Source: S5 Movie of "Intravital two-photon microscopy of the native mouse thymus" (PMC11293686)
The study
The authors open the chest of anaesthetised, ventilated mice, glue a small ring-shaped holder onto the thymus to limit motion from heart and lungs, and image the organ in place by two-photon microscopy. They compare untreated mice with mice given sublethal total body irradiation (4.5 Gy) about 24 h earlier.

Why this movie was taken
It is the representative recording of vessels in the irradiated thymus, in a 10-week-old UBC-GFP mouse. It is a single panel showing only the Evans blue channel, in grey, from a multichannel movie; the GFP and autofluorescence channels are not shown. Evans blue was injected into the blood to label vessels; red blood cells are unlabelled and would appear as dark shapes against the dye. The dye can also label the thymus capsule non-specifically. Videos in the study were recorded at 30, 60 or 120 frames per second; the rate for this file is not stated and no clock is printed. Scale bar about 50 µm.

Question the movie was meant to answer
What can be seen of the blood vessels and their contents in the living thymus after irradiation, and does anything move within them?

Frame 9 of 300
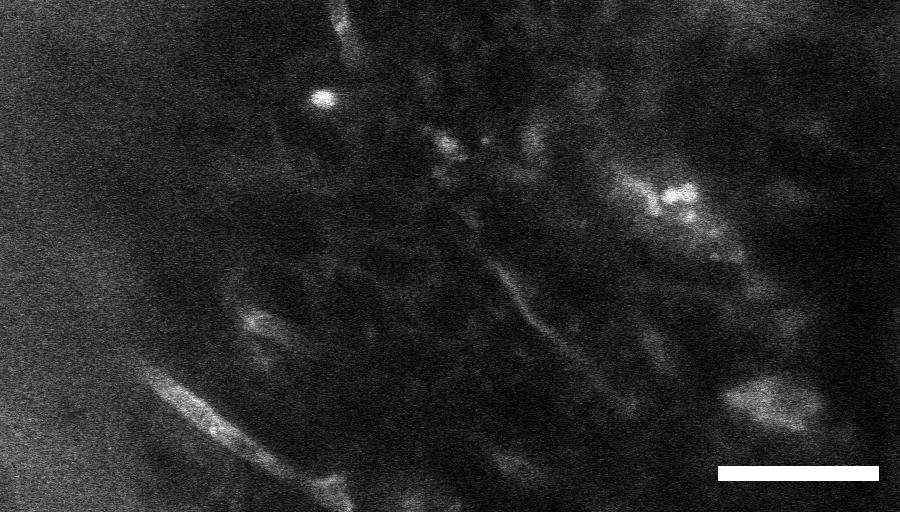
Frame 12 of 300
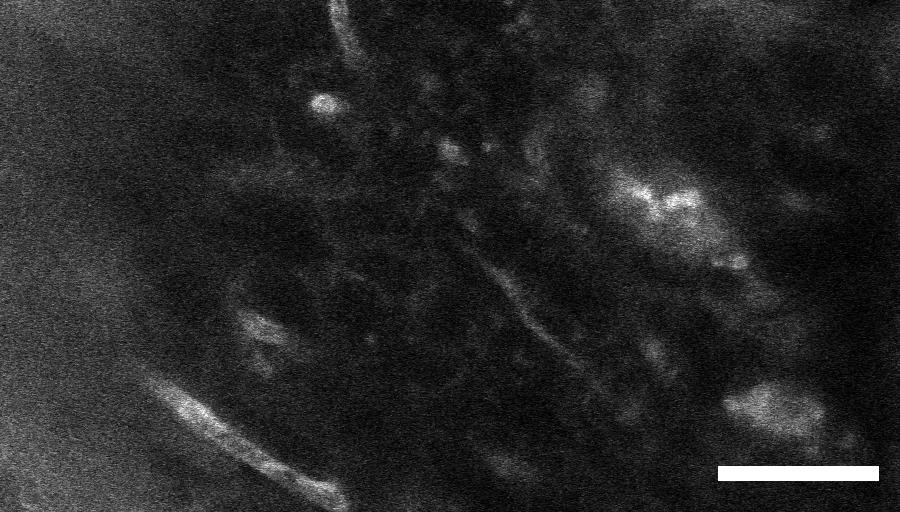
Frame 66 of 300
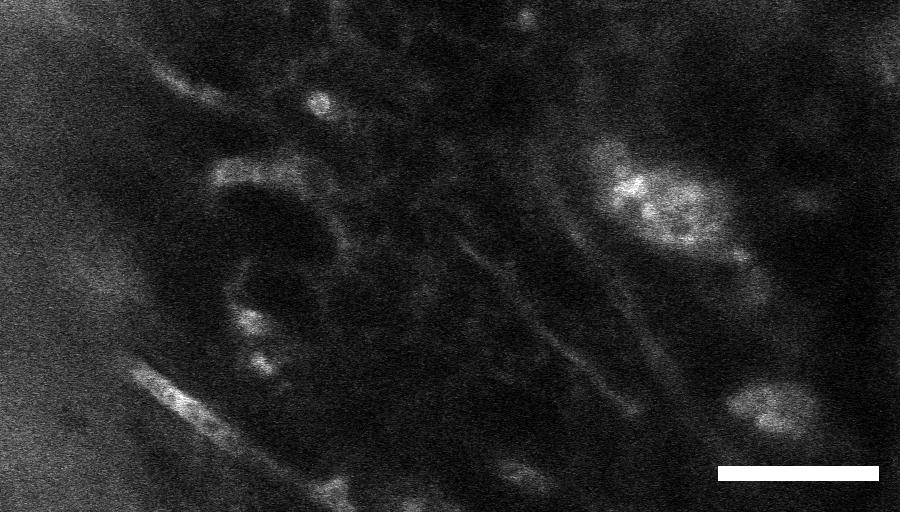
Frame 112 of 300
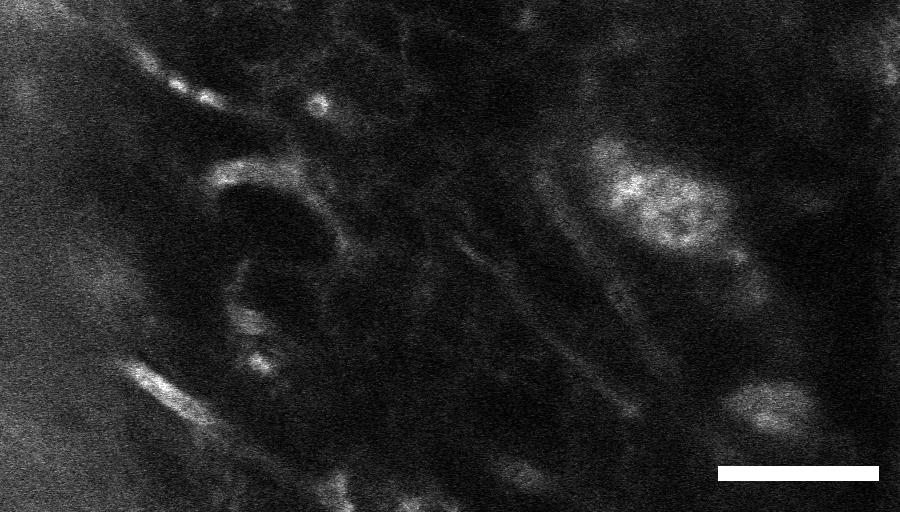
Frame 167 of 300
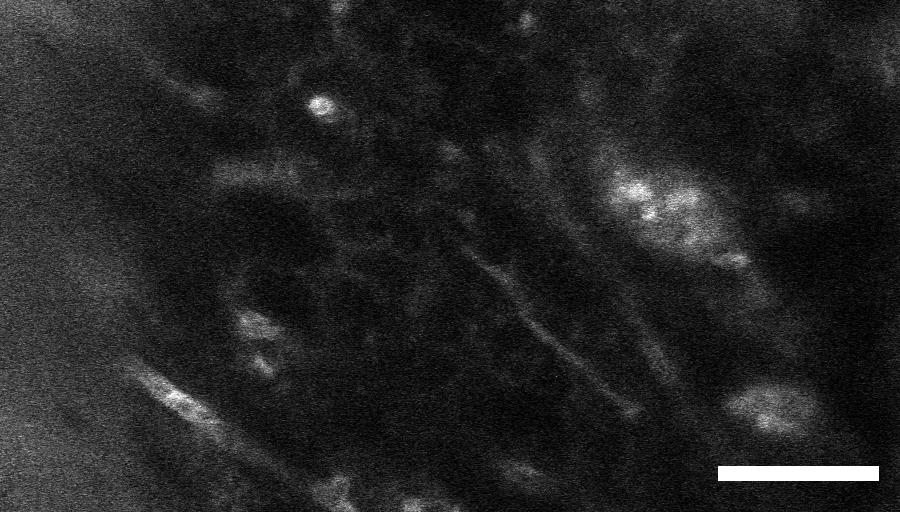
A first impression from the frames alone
A capillary stops and restarts by itself, and its timing does not suit simple squeezing by the moving organ. Seen: plasma slides away from the fork in most visits, slows at 92-95, and is parked as a bright cell-poor stretch at 105-108. In the kymograph this visit is the brightest block and lacks the usual internal stripes. Patterned contents return at the next visit, near 115-118, and sliding is measured again at 125-129. The combined organ motion nearly repeats every 56 frames, so frames 161-164 are at nearly the same motion phase as the arrest. There the vessel flows (2.5-5 µm per frame at 160-163). Inference: if organ motion alone pinched the vessel, the stop should recur at that phase. A passing leukocyte plug, or a switch of pressure or red-cell load between the arms of the fork, therefore becomes more likely. Neither is seen directly, and the motion phase slips slowly, so pinching is weakened but not excluded.

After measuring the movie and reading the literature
Blood in one thymus capillary briefly stops
In one forked capillary of a living irradiated mouse thymus, blood stood still once, for at least about a fifth of a second, and then flowed again; this did not recur at the organ-motion positions that could be compared, and its cause was not seen.

What could not be tested comes first. The cause of this stop is not visible, flow in other vessels at the same moment could not be measured, and the material gives no fair comparison of irradiated with untreated thymus.

What is seen is one stop in one capillary. Away from the event, blood moves from the fork at a median of 14 pixels (4.3 µm) per frame, and 51 of 56 measurable pairs move at least 7. From 93 to 96 the step falls to 3-5 pixels. From 103 to 108 the contents stay within 3 pixels per frame, in both halves of the vessel. At 118-119 there is again almost no movement, and by 125-129 flow is back at 8-15 pixels. The first reader's stop is real, but starts by 103 and the restart comes later than 115-118.

At an inferred 30 frames per second, the stop directly seen is about 0.17 s. The slow or stopped span, 93-119, is about 0.87 s, but focus is lost within it and the pattern could not be followed across the gaps.

The organ moves with two rhythms, of 11.155 and 8.090 frames. Of 16 frame pairs at nearly the same position in both rhythms, 11 could be measured and none was stopped; 10 moved 7 pixels or more, the other being a probable mismatch. This argues against squeezing at a fixed moment of the motion. It is not complete: four matched pairs at 192-196 are too smooth to measure, and distal width read low at 105-107.

The leukocyte plug is a guess. The GFP channel shows no unusual cell in the visible lumen, but a spike-in test shows that only bright cells would be found reliably: 60 of 64, against 13 of 64 at median tissue brightness. A switch at the fork and a wider dip in supply remain equally open.

The untreated movie has no stop in two larger connected segments, but both slow to about a third of their usual speed near its end. Flow in the thymus therefore fluctuates without irradiation too.

The paper reports one velocity per vessel and describes no stops; all its figures were viewed. Brief capillary stalls are well documented in mouse cortex. What remains new is a single, short example in the native thymus: real, modest, and unexplained.

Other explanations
(a) White-cell plug (subset of the best reading), about 0.25. For: common cause elsewhere. GFP in S4: event frames show no excess above the usual range (largest 15.6; 95th percentile of other frames 24.5). But the test is weak: digitally added 5-7 µm cells were found in 60 of 64 trials if bright, 45 of 64 at medium brightness, only 13 of 64 at median tissue brightness. So a bright cell in the visible lumen is unlikely, a dim one or one out of view is not excluded.
(b) Red-cell load or pressure switching at the fork, about 0.25. For: stop lies just beyond a fork; bright plasma in the fork and upper arm at 109 and 114. Against/untested: arms are never in focus long enough to measure.
(c) Fixed-phase squeezing by organ motion, about 0.12. Against: 0 of 11 measurable matched pairs stopped. For: four stop-phase pairs near 192-196 unmeasurable; distal width low at 105-107.
(d) Organ-wide or systemic flow dip, about 0.2. For: untreated S3 shows slowing in two connected segments together, so supply can fluctuate. Against: motion rhythm continues unchanged through the event, which does not measure pressure. Other vessels unmeasurable.
(e) Depth, display or aliasing artefact, about 0.03. Against: two halves of the vessel agree and the same method reads 7 px or more in 51 of 56 other pairs.

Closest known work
PMC10495839 (opened in passages), nearest: brief capillary stalls in mouse cortex, most <8 s, majority very short. Same: a single capillary stops and restarts. Differs: brain, many capillaries, no irradiation. PMC12340613 (opened in passages): spontaneous stalls of a few seconds in cortex, also in healthy mice. PMC6803816 (opened in passages): neutrophils and microthrombi occlude capillaries in the beating heart after ischaemia-reperfusion; lasting, injury-driven. PMC6750893 (abstract only): red cells and flow balance at capillary forks; a lead only. PMC11293686 (source, opened). Left as new: one example in the native thymus. Ten limited searches of titles and abstracts or fewer cannot show that none is in print.

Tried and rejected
Corrected after rechecking: the first version said untreated S3 had no sustained stop and left out its strong slowing. 13 of 241 and 5 of 190 single-pair shifts there are <=4 px.
The 56-frame phase comparison was replaced by the two-rhythm fit.
Bridging focus gaps by pattern matching failed the chance test.
Flow in three other vessels: no usable measurement.
GFP spike-in: negative result valid only for bright cells.
Backward creep of the block between 108 and 119: not separable from depth change.

